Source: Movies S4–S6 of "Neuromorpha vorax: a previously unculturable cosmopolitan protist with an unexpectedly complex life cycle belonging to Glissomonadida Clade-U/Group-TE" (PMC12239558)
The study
The authors isolated this small glissomonad (Cercozoa) from maize rhizosphere, grew it in soil-extract buffer with bacteriophage lysate as food, and used microscopy to describe its cell forms.

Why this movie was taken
It is part of the basic description of those forms. The file holds three clips, presumably in caption order: S4, a small cyst-like cell; S5, a large trophic (feeding) cell, a form with long thin filopodia; S6, a cluster of cells. Where one clip ends and the next begins is not stated. No gene is altered and no fluorescent marker is used: these are greyscale transmitted-light images, taken through the bottom of culture wells on an inverted microscope, so grey levels reflect only optical contrast. There is one view at a time. Frame interval and total duration are not given, and no clock is visible in the first or last frame. The first frame has a 5 µm scale bar; the last has none, and its magnification may differ.

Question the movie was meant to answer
What, if anything, changes over time in each clip in the shape, number, position and visible contents of the cells and their extensions?

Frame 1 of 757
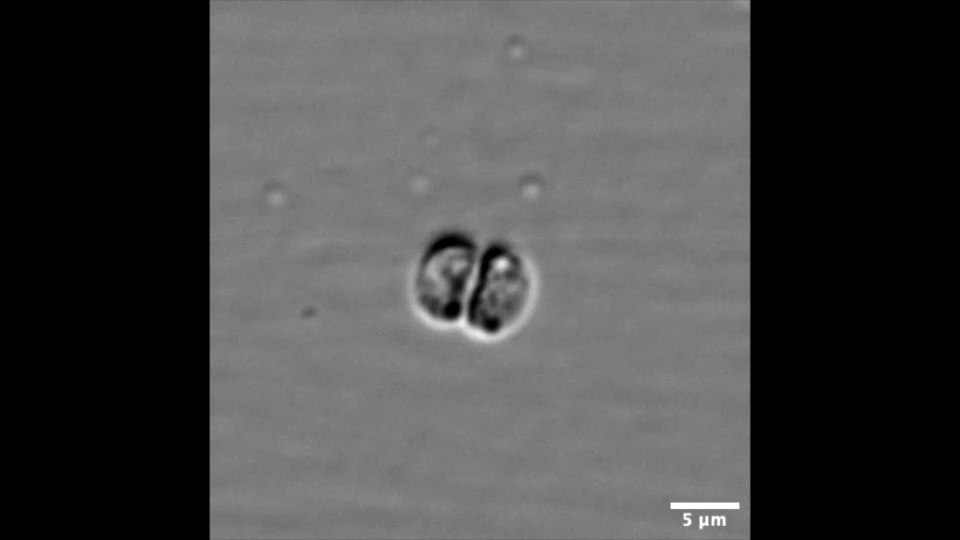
Neuromorpha vorax is a soil glissomonad, a tiny cercozoan that lives among bacteria around maize roots. In glissomonads generally, trophic cells glide on a flagellum or extend thin, actin-based pseudopodia to find and engulf prey, then digest it in food vacuoles. When food runs low or conditions worsen, many round up, withdraw their extensions and become cysts. Here the cells have been fed phage lysate in soil-extract buffer, and the three clips ask how a small cyst-like form, a large filopodial form and a cluster each behave over time.

The first clip opens on a compact, apparently resting form with no visible filopodia or flagella. It consists of two closely pressed bodies, each roughly 4 by 6 µm, flattened against each other along a sharp, straight boundary. That boundary suggests two daughters that have just divided, or are finishing division, though two cells that met and stuck would look the same, and one deeply cleft cell is not excluded. Each body holds granules and refractile spots, probably vacuoles or stored reserves. Without a label, I cannot identify a nucleus or confirm a cyst wall; the bright rim may be only an optical halo. The few small particles nearby could be bacteria or lysate debris. Whether the pair moves, separates or stays dormant needs later frames.

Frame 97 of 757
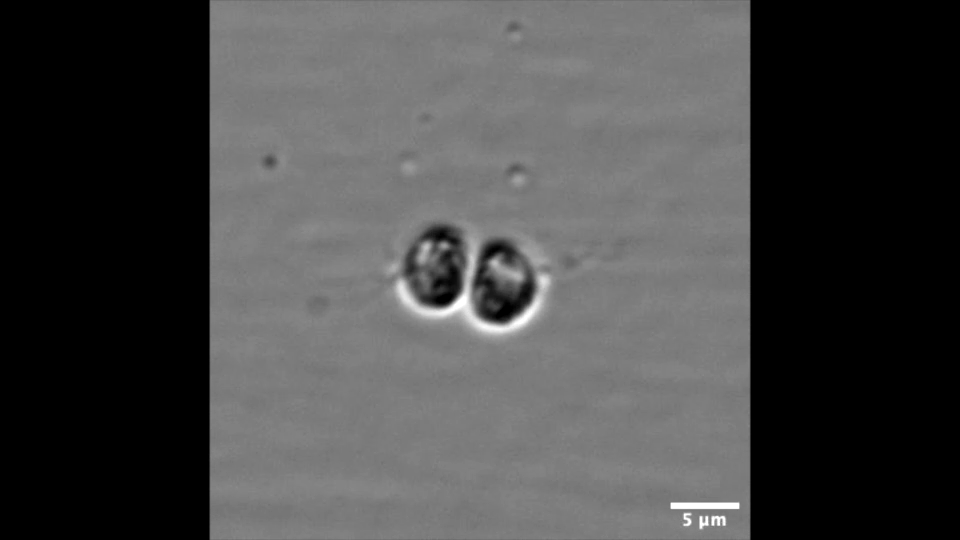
The pair is not dormant: the two bodies are rounding up, easing apart and putting out thin extensions. Their flat shared face has become two curved surfaces with a clear gap, and their centres have moved from about 4 to about 5 µm apart. This favours two daughters late in division over one cleft cell, although two adhering cells letting go would look similar, and a fine bridge could still join them.

The processes appear almost together: by frame 25 a short one leaves the outer side of one cell, and by frame 29 a longer, faint one leaves the opposite, outward side of the other. From about frame 41 the longer process splits close to its root into at least two strands (clearest at frames 53 and 73), which swing to new directions within a few frames and now reach roughly 6 µm. They could be actin-based filopodia gripping the substrate, perhaps helping pull the cells apart, or a pair of flagella sharing one root; without a label, I cannot tell. The granules inside also rearrange, suggesting active cytoplasm, though a focus shift probably explains much of the overall darkening.

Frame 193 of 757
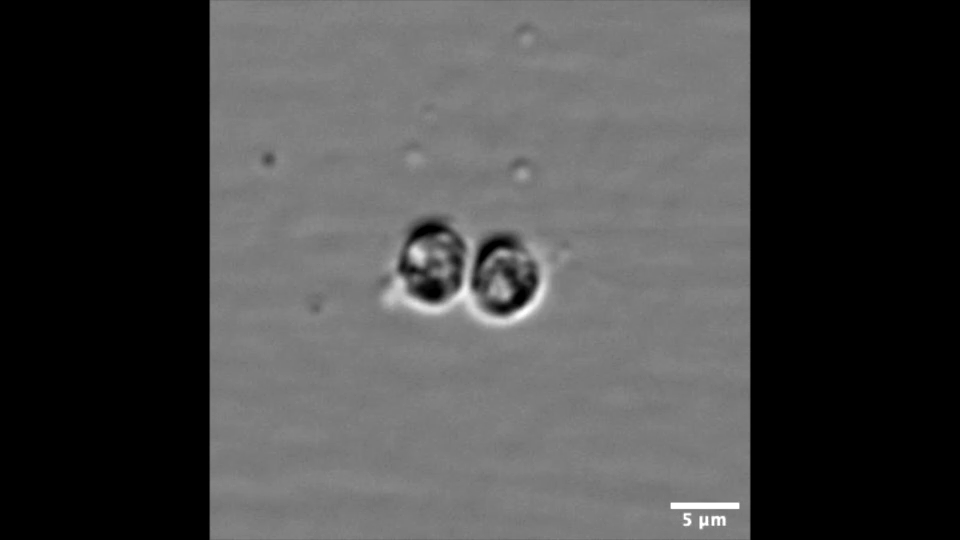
The two cells have stopped moving apart, but each keeps its outer process in motion. Their centres stay about 5 µm apart, and the pair hardly moves against nearby particles, so either the separation has stalled or a thin bridge or adhesion still holds them.

One cell's process is wavy, then forked or V-shaped (frames 113–129), then a curve of about 8 µm, then nearly straight (frame 177), always from the same outward-facing site. The other cell's process lengthens and bends by frame 161. This swinging about a fixed base makes my earlier idea of gripping filopodia pulling the cells apart less likely and favours flagella, perhaps two on the forked side, as glissomonads are typically biflagellate. Flexible filopodia remain possible.

By frame 193 both processes are nearly lost from view, through withdrawal or leaving focus. A small bulge sits at one base, perhaps a bleb, a short pseudopod or a folded process. The granules keep rearranging, though focus contributes.

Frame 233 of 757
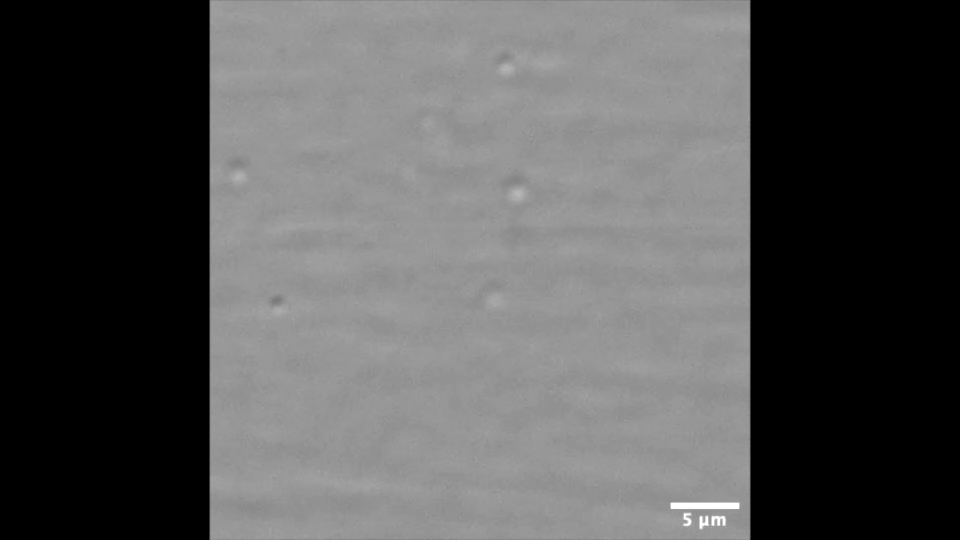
The two cells let go of each other and leave as separate motile flagellates. They stay paired through frame 207. The record then jumps: at frame 209 the background is suddenly brighter, the nearby particles have shifted, and both cells already sit looser with long curved processes beside them, so time was probably skipped and the moment of release is not shown.

Both cells then change shape freely. By frame 213 one spreads and flattens, and by frame 219 it is stretched to about 9 µm with its centre about 8 µm from its partner. Such deformation implies a flexible surface, not a rigid cyst wall. The stretched cell carries two processes at its tapered end at frame 219, and at frame 225 the partner is a teardrop with at least two thin processes, one longer than the other, at its narrow end. Paired processes on both cells strongly support biflagellates over filopodia.

One cell, probably the stretched one, moves about 20 µm between frames 221 and 223 and is gone by frame 225. The other keeps bending and turning until frame 231 and is gone by frame 233 while the particles remain, so both probably swam or glided off. No empty wall is visible, which weakens hatching from a walled cyst and favours daughters dispersing after division.

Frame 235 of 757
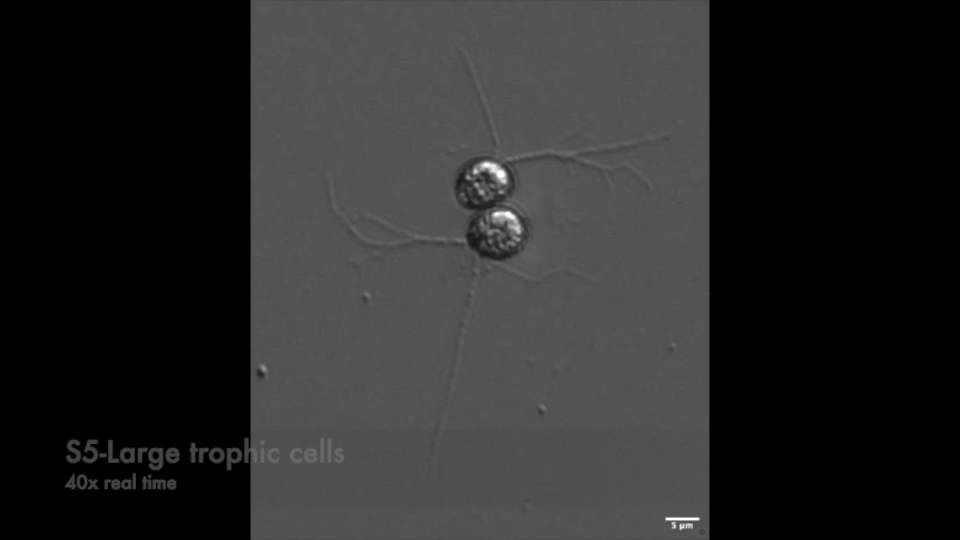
The second clip begins here with different cells, so nothing links this form to the departed flagellates: the title names large trophic cells played at 40 times real time. Two rounded cells, each about 9 µm across and so clearly larger than the S4 bodies, sit pressed together and spread a sparse net of filopodia over the substrate. The longest runs about 34 µm, nearly four cell diameters, and others fork several times.

The filopodia leave from a few sites on the outward sides, with none visible at the contact. Such thin, branching arms are probably actin-supported, unlike the unbranched flagella of S4, and would let a stationary cell sample a wide area for food at little cost in cytoplasm. Small beads along the longest could be cargo, extrusomes or stuck particles. Both cells are packed with granules, probably food vacuoles or reserves. Whether they are sisters after division or neighbours that met is open.

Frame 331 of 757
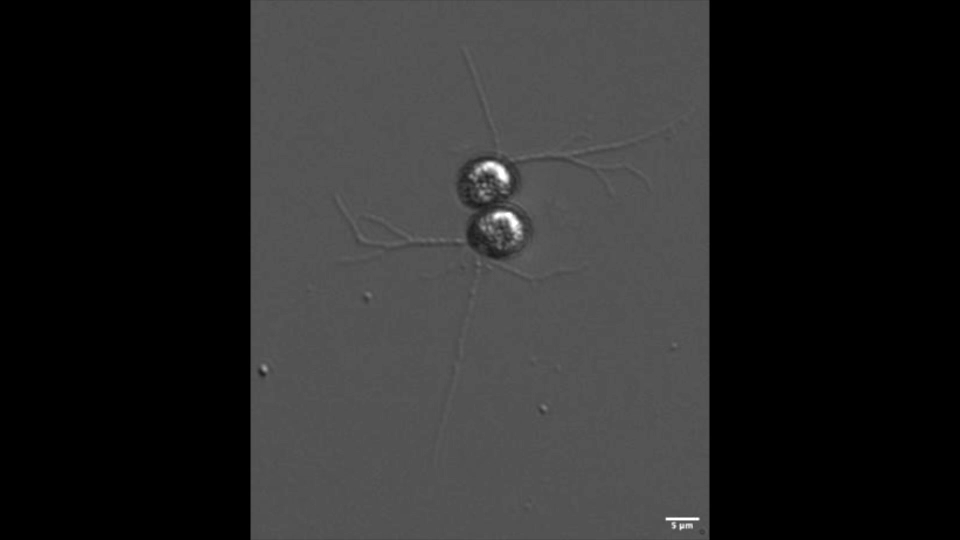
The two trophic cells stay put, rounded and pressed together, while they remodel their filopodia and carry beads along them toward the cell bodies. The bodies shift by only a fraction of a micrometre and show no sign of separating, whereas the S4 pair dispersed as flagellates. The main arms keep their roots and overall directions, so the proximal shafts are probably anchored to the substrate or stiffened by a stable core.

Growth and withdrawal occur together. One forked arm extends its far tip by roughly 4–5 µm, the longest branch on the opposite side loses its curl, straightens and shortens by about 3 µm, and beside the root of the longest filopodium a new curved process grows out by about 3 µm. Local actin assembly and disassembly could explain such independent tips, letting stationary cells renew their search area.

The beads on the longest filopodium creep steadily inward: one covers about 4 µm in this interval, at probably about 2 µm per minute, and those nearest the cell reach its edge. Knots on the forked arm shift inward more slowly. In mammalian cells, particles bound to filopodia ride inward on retrograde actin flow at similar steadiness (PMC2518865), a plausible mechanism here. Whether the beads are food, membrane swellings or organelles is open, and no capture is visible.

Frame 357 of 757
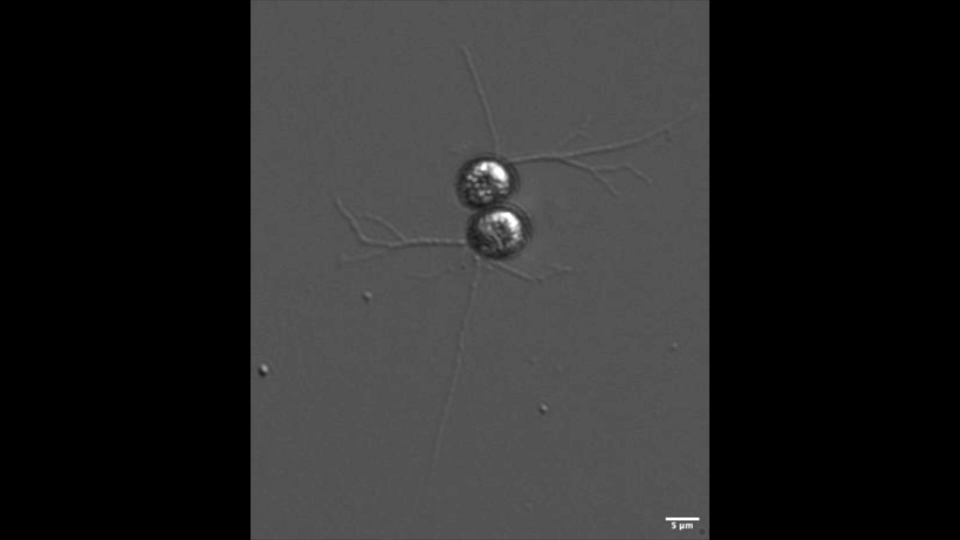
The two trophic cells remain anchored and in contact, and continue to remodel mainly the fine outer twigs of their filopodia. On the many-branched arm of one cell, a small curled side twig opens into a short forked process pointing away from the shaft, reaching about 2–3 µm, while neighbouring twigs become more angular. The other cell's shortest arm loses a little of its faint tip and gains a tiny fork there, and the young process beside the root of the longest filopodium lengthens by nearly another 3 µm. The main shafts and their roots hardly move, supporting the idea of a stable proximal core with local assembly and withdrawal at the ends.

The beads on the longest filopodium keep creeping inward, and the one I followed now arrives at its root. Material is therefore being delivered toward the cell, but I cannot see it enter and cannot call this feeding. The granules keep rearranging in both bodies while nearby particles stay about equally sharp, so real cytoplasmic movement is now likelier than refocusing alone. Neither cell separates, divides or visibly captures prey.

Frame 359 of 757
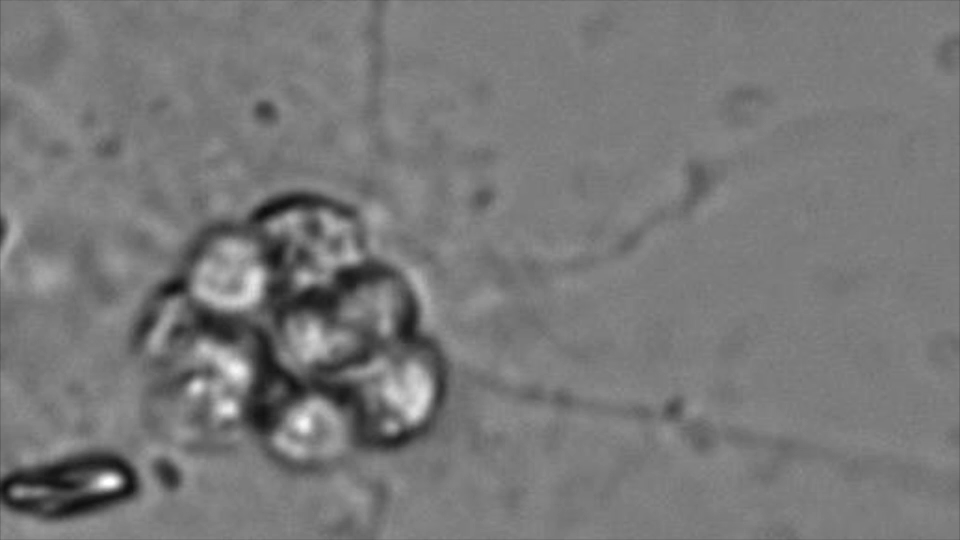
The third clip has begun, with a cluster of *Neuromorpha* cells that has no demonstrated link to the pair in S4 or S5. About eight rounded cells, some overlapping in depth, press together while thin processes, probably filopodia, extend outward. The cluster therefore appears to pair close cell contact with long-range exploration of the substrate, as the S5 pair did.

One process leaves near the outermost cell and runs far past the cluster, carrying small knots. A second is bent, with a thicker knot partway along, and others run to opposite sides. Their roots fade near the cells, so I cannot assign each to an owner. The knots could be swellings, moving cargo or attached particles; capture is not shown.

One cell is coarsely granular and others contain bright refractile regions, which may reflect different vacuole contents or simply different depths. Repeated division without dispersal, or aggregation, could build such a cluster. Without a scale bar here, I cannot compare sizes with the earlier forms.

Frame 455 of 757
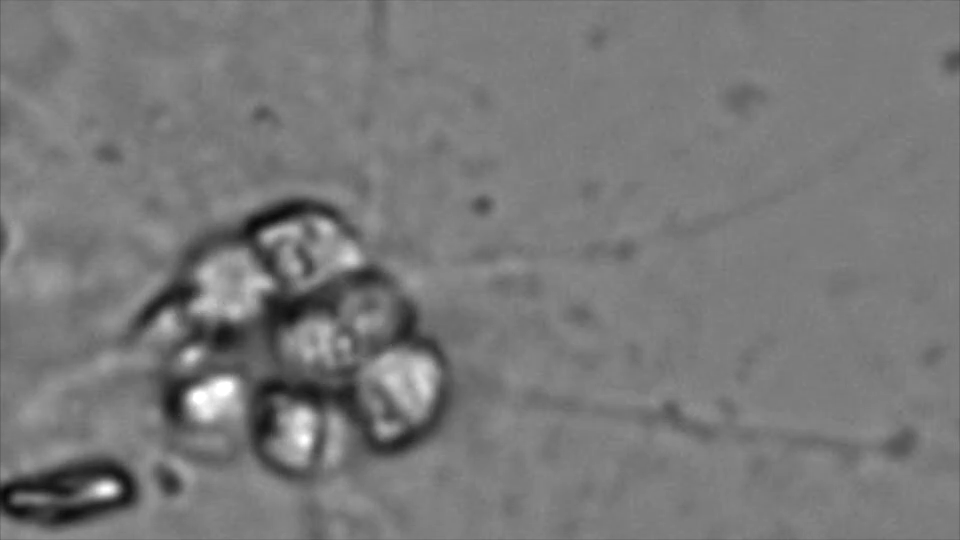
The cluster is loosening on one side but has not yet released a cell. The clip's title announces gliders and gives 200 times real time, so this interval probably covers about ten minutes. The bodies keep their overall arrangement while changing shape, and a gap opens between the two lowest neighbours, suggesting weakening adhesion or cells pulling apart. From frame 423 the lowest cell shows a sharp internal line setting off a paler lobe, which could be a division furrow or an overlapping neighbour. Its contents and those of others rearrange repeatedly, so they look active rather than dormant, though focus contributes.

The upper long filopodium is rebuilt quickly: bent, forked at frame 391, straight by 407, short at 439, then long and faint again. The lower one keeps its course and its midway knot, yet material travels along it: a spindle-shaped thickening enters its outer part by frame 435 and slides inward almost two cell diameters, coming to lie beside the fixed knot at frame 455, while a second bead appears farther out. Fixed swellings and inward traffic therefore share one process. From about frame 441 a faint, broad process also leaves the outermost cell on the opposite side, perhaps a new filopodium or pseudopod.

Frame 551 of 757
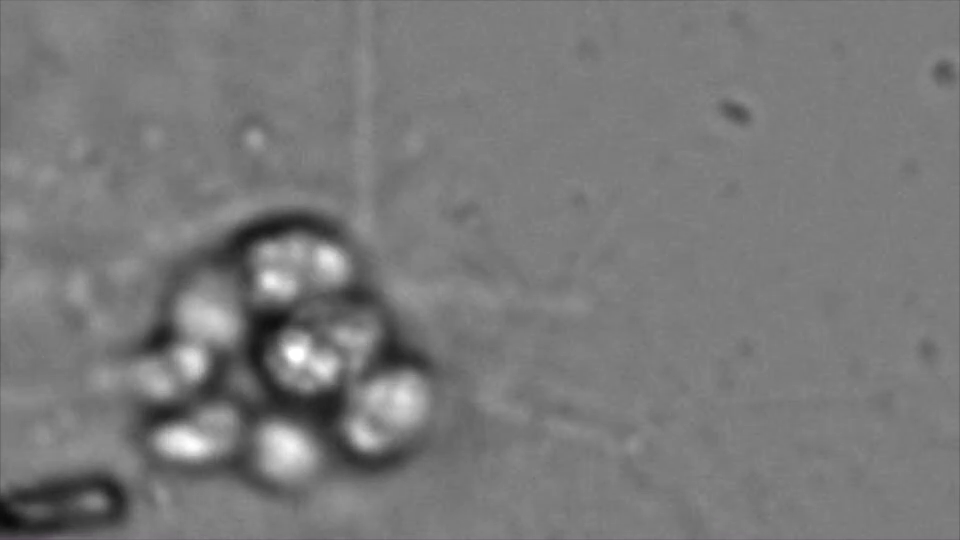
The cluster now releases a cell by amoeboid outflow. The outermost cell on the loosened side pours itself along the broad process I noted earlier: by frame 479 the process is thick and bright at its far end, by frame 497 the cell's rear has shrunk to a small round body, and by frame 517 that rear has been drawn into a single elongated cell outside. It then blurs and is out of view by frame 525, so it probably lifted off or moved away above the substrate. Squeezing its contents through a narrow neck would let a soft cell free itself from adhering neighbours.

The neighbour left behind stretches at frame 519. By frame 531 two bright bodies are joined there by a thin beaded strand, and by frame 549 they lie separate. This could be division, or a second cell overlapping or arriving, since a blurred body passes nearby at frame 525. About eight bodies are again present, and at frame 551 one of the two begins a new outward process.

The lowest cell loses its internal line by frame 487 and stays one rounded body, which weakens the division reading for that cell. The two long filopodia on the opposite side reach far until about frame 487, then look shorter or fainter; a focus shift, which also smooths the cell contents, prevents me from confirming withdrawal.

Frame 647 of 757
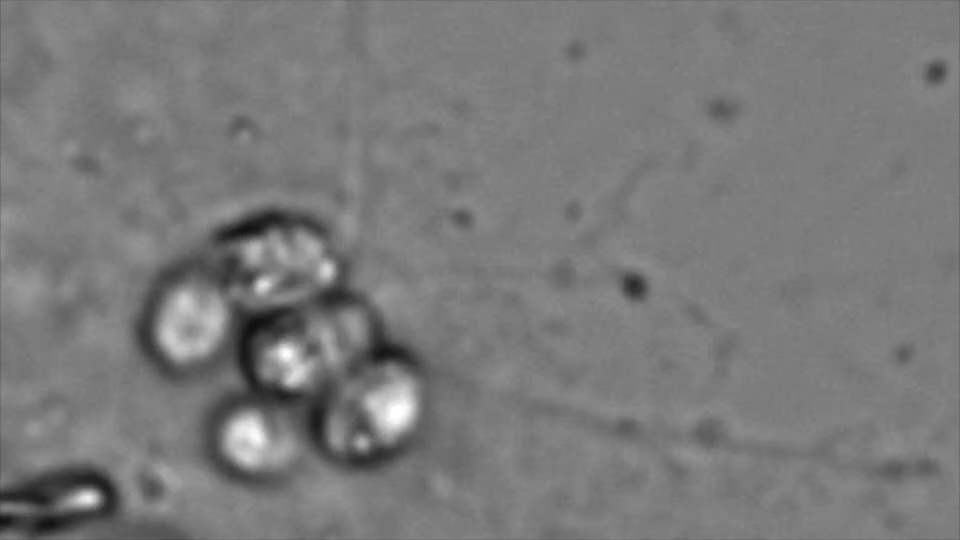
The cluster sheds two more cells by the same outflow, one after the other, while a stationary core keeps its place. The first sends a process outward from frame 551; its outer end rounds up by frame 567 while its rear shrinks to a small ball, the ball is drawn in by frame 583, and the whole cell blurs and leaves by about frame 599. The neighbour, briefly compact against the cluster, repeats this from frame 611: its front is round by frame 627, its rear a tiny remnant at frame 631, and it is gone by frame 647. Each exit takes roughly four to five minutes. The small and large bodies seen outside are thus most likely rear and front of one cell, not two cells. About six cells remain of eight. These are probably the gliders the title names; I see no flagella, and whether they are daughters or visitors is unresolved. The lowest cell stays rounded, with a wider gap around it.

The stationary cells meanwhile extend their filopodia. The upper one lengthens and forks into two long branches by frame 631, and the lower one reaches much farther, its outer end kinked before straightening by frame 647. Its midway knot stays put while smaller thickenings again move inward along its outer part from about frame 630. The core therefore seems to keep exploring while mobile cells disperse; no prey capture is visible.

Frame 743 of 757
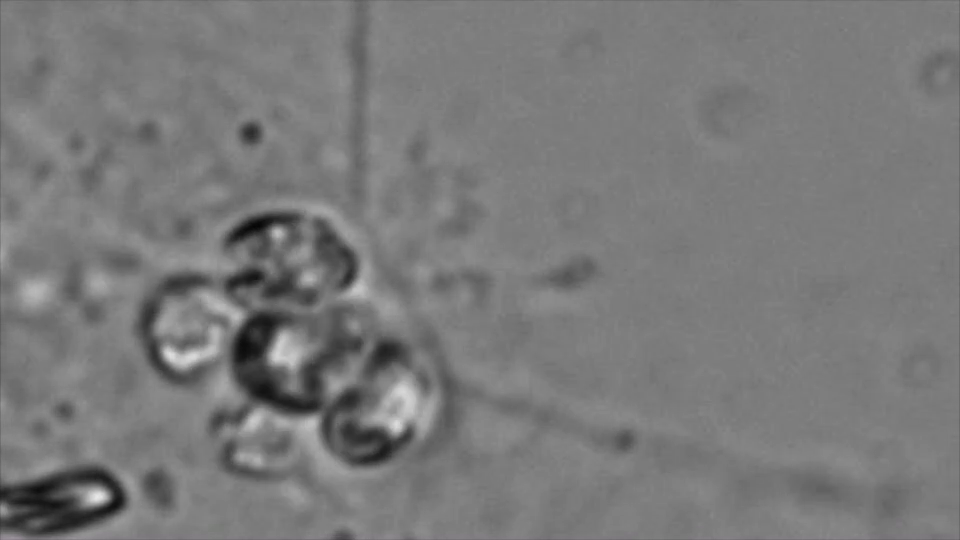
The remaining cells stay anchored as a cluster and repeatedly move material inward along the lower long filopodium. At frame 649 a blurred, rounded cell crosses just above the cluster, is at the field's edge by frame 651 and gone by 653: a motile cell passing by, perhaps one of those released. None joins, so the loss lasts through this interval, roughly another ten minutes.

Thickenings form on the outer part of the lower filopodium and slide toward the cells one after another. The clearest, at frame 707, travels about two cell diameters to the fixed midway knot by frame 723, in under two minutes, squeezes past it by frame 727 and continues as a diffuse swelling to the cell side by about frame 737. The knot stays, so it is probably an attachment or lasting swelling, while the moving ones could be cargo on retrograde actin flow or membrane swellings; the movement looks like delivery to the cell, but uptake is not visible.

The upper filopodium is rebuilt instead: curved outward by frame 657, forked at frames 683–693, straight again by 703. A dark particle lies on or beside it and ends closer to the cells by frame 695, then stalls; it could be a tethered bacterium, but no engulfment is visible. The lowest cell loses its rounded outline from frame 695 and gains a small outer lobe, suggesting a flexible surface, although refocusing contributes.

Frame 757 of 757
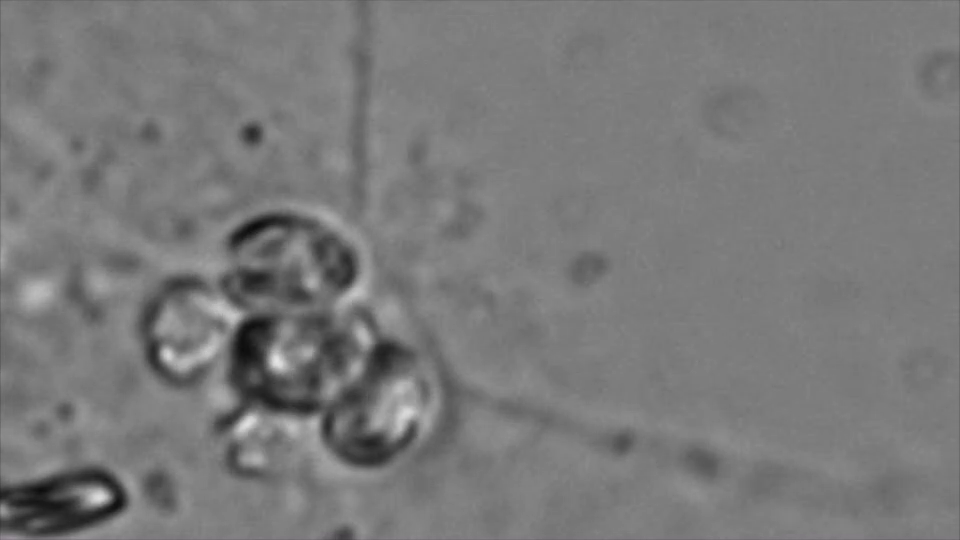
The anchored cells draw yet another thickening inward along the lower long filopodium while their bodies stay put. A diffuse swelling beyond the midway knot shifts steadily toward the cells by about one cell diameter, in roughly one and a half minutes, and becomes a compact bead by frame 757. The knot itself does not move, as with the earlier swellings that passed it, so this is recurrent one-way traffic rather than a single event. Retrograde actin flow or motor-driven transport could carry the bead; a travelling membrane swelling is also possible. This one has not yet reached the knot or a cell.

The thin process seen with the particle beside the cluster disappears by frame 748, and the particle stays behind, slightly farther out. That weakens the idea of a bacterium being drawn in.

The lowest cell keeps its small lobe as a short projection, so its surface remains flexible, and the central cell's refractile contents keep rearranging. No cell joins, divides or leaves.

